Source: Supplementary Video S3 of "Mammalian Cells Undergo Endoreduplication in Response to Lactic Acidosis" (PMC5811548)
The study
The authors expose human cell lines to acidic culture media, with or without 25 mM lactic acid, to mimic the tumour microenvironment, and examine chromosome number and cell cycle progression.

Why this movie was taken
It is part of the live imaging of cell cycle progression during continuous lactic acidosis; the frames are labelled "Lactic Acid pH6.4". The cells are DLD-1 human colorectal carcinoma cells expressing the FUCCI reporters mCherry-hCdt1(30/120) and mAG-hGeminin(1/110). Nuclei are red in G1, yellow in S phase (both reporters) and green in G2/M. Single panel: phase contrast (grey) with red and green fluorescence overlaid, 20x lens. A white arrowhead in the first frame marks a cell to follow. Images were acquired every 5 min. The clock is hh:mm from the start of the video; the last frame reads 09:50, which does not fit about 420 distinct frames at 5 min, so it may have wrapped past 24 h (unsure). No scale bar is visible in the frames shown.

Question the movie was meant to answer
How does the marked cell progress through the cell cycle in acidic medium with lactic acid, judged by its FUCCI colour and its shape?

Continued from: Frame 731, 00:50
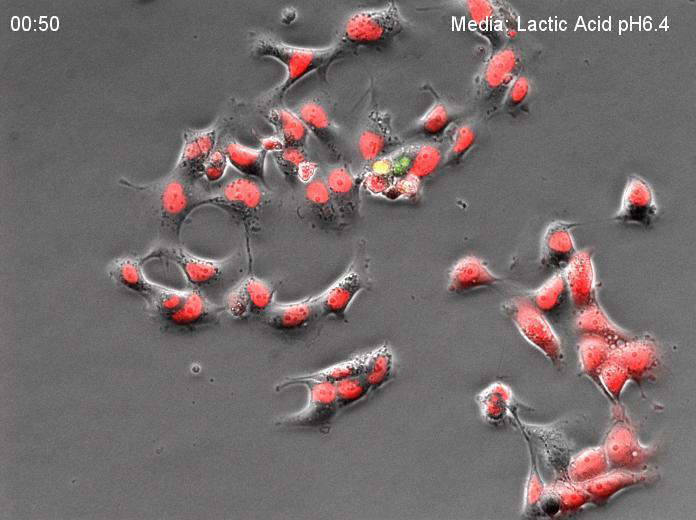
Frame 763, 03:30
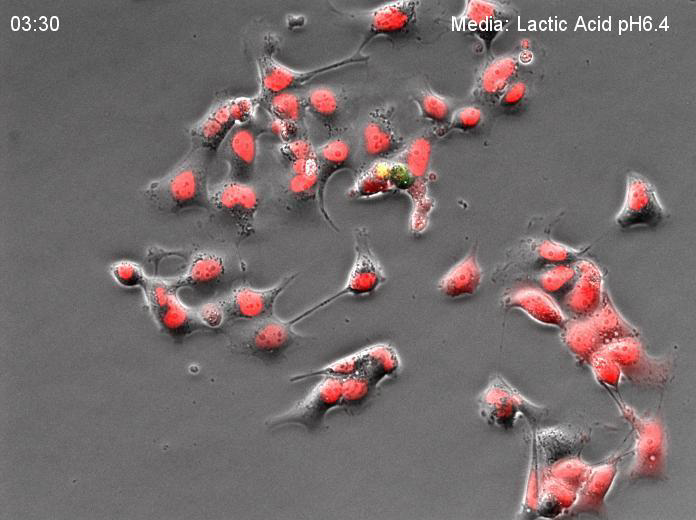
The hCdt1-positive cells remain in their G1-like hold while contractile tension breaks the sheet into smaller groups. Its lower cells lose their last links to the upper part by about 03:00, and two neighbours along the lower arc separate until only a taut tether joins them from 02:10. At the sheet's top the marked cell, still hCdt1-positive with one nucleus, draws away until thin processes span the gap to its neighbour. In the smaller colony, one flank cell loses its process yet stays spread, and the neck draws into fine threads as its upper cells extend a thin lamella. These cells are adherent and motile, so this looks like weakened cell-cell contact under traction rather than death; whether acidity weakens the junctions is a guess.

In the central cluster, the blebbing body bulges out from 01:40 and extends a beaded arm by 03:30, so its cortex is still active. Geminin is compact again from 01:20, so the dimming I linked to nuclear breakdown was not lasting loss; its granular, darker look at 03:30 may be overlap. The double-positive body neither divides nor resets. No other nucleus visibly gains geminin.

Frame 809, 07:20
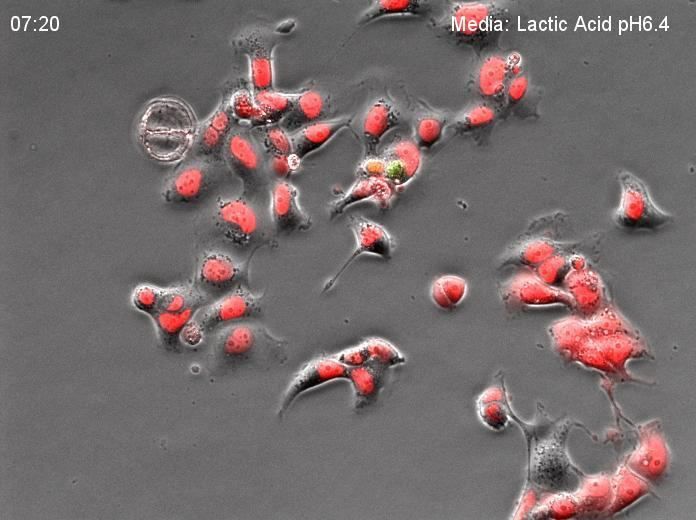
The hCdt1-positive cells stay in their G1-like hold, and none visibly gains geminin, while traction keeps dismantling their contacts. The taut tether between the two lower-arc neighbours lets go between 06:00 and 06:40. Its owner then draws in the freed tail and shifts toward the sheet, as expected when adhesion at one end fails and actomyosin contracts. The marked cell also separates from its neighbour at the sheet's top, trailing a thin process, and partly leaves the field by 07:20 with hCdt1 alone.

The isolated cell between the colonies rounds from about 05:20 to 06:40 without geminin. By 07:20 a curved boundary crosses it, so it may be folded or two apposed cells; with hCdt1 alone throughout, ordinary mitosis is unlikely. The smaller colony's left flank cell also contracts but keeps hCdt1.

In the central cluster, the beaded arm retracts by 05:20 into a blebbing ball that partly flattens by 06:40. The double-positive body shifts toward hCdt1 from 06:40, so geminin may finally be falling there; an earlier shift reversed. The neighbouring geminin patch persists. The large partitioned disc drifting past is probably floating material, not a dividing cell.

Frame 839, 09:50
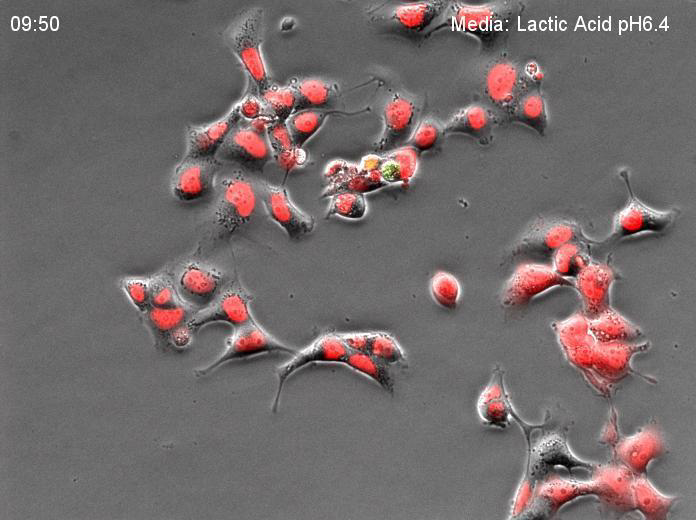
The hCdt1-positive cells end the movie (about 69:50) still in their G1-like hold: none visibly gains geminin or divides, yet they are actively rebuilding contacts. In the sheet's lower left, one flat cell narrows by 08:10, sends out a long process and reaches the neighbouring lower group by 09:20-09:50. The isolated cell at right also appears to link to the smaller colony. So traction breaks contacts but does not stop new ones forming, and the cells' motility machinery outlasts their cycling.

The tailed cell draws in its process by 07:40, re-elongates, then rounds against the central cluster by 09:50. There, the blebbing body stretches and blebs again, while the geminin patch and double-positive body persist, so the fall in geminin I suggested is not supported. The isolated round cell becomes an oval with one apparent nucleus, favouring folding over two cells.

The marked cell moves back into view and ends with one hCdt1-positive nucleus, about 18 h after it lost geminin. It has therefore passed from G1 through an S/G2-like state to a G1-like state without mitosis, which best fits mitotic skipping, as do its neighbours' geminin losses without division.

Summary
FUCCI reads two degradation systems: SCF-Skp2 removes the hCdt1(30/120) fragment as cells replicate, and APC/C-Cdh1 removes geminin in G1 [PMC10958192].

At 00:00 the cells cycle asynchronously, and about five already in late G2 or mitosis divide by 03:20. After that, clean division stops. Geminin builds up in most upper-group nuclei (about 27 of 36 by 14:40), but most geminin-positive cells stay flat. From roughly 16:00 to 52:00 they lose geminin without rounding, leaving one undivided, usually hCdt1-positive nucleus, probably through APC/C-Cdh1 switching on in interphase. A minority contract and bleb; some probably divide abnormally or die. By 46:10 only about 3 of 34 upper-group nuclei keep geminin, with nuclear number almost unchanged, and no other nucleus gains it to the end (69:50, as the clock wraps at 60 h), while cells keep moving and remodelling contacts.

Clock steps are 10 min, but the control movie steps 5 min per image, so probably every second image is shown and clock times are real.

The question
The marked cell skips mitosis. The arrowhead follows it to about 04:00 and it can be traced to the end. It is in G1 (hCdt1 alone) until about 07:00, gains geminin until both reporters match near 17:40, and holds a geminin-dominant, S/G2-like plateau from about 21:00 to 44:00. It stays flat with one nucleus; a brief compaction around 38:30-40:00 shows no envelope breakdown. Geminin falls clearly from about 48:00 and is gone by 52:00, leaving hCdt1 in one larger nucleus to the end.

Several neighbours do the same, most clearly at 30:40-33:10 and 40:00-41:50. Some cells attempted mitosis, so skipping is not universal. DNA content was not measured, so doubled DNA is inferred.

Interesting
1. Skips differ. One cell had lost hCdt1 and regains it only as geminin goes (30:40-33:10), whereas the marked cell never fully loses hCdt1 and sheds geminin over hours. Skp2 activity may be partial in these slow cells. Sure of the difference, unsure of the cause. Test: single-cell traces with a CDK2 sensor, and Cdh1, Emi1 or Skp2 manipulation.

2. Two smaller-colony cells lose geminin undivided (by 16:10 and about 30:00) and become reporter-free, without hCdt1 returning. They may never have expressed the hCdt1 reporter, or Skp2 may stay active. Low confidence on cause. Test: proteasome inhibition, reporter mRNA and DNA content.

3. Contraction is often reversible: a refractile strand at 58:50 respreads by 60:50. Early mitoses also blebbed and stretched, so shape alone is a poor marker of mitosis or death here. Fairly sure. Test: histone and caspase reporters, with ROCK inhibition.

4. The hold may be reversible. In the paper's movie switched to control medium by 24 h, geminin-positive cells are plentiful later and many nuclei are very large, but that acid exposure was shorter. Test: the same switch after 50 h.

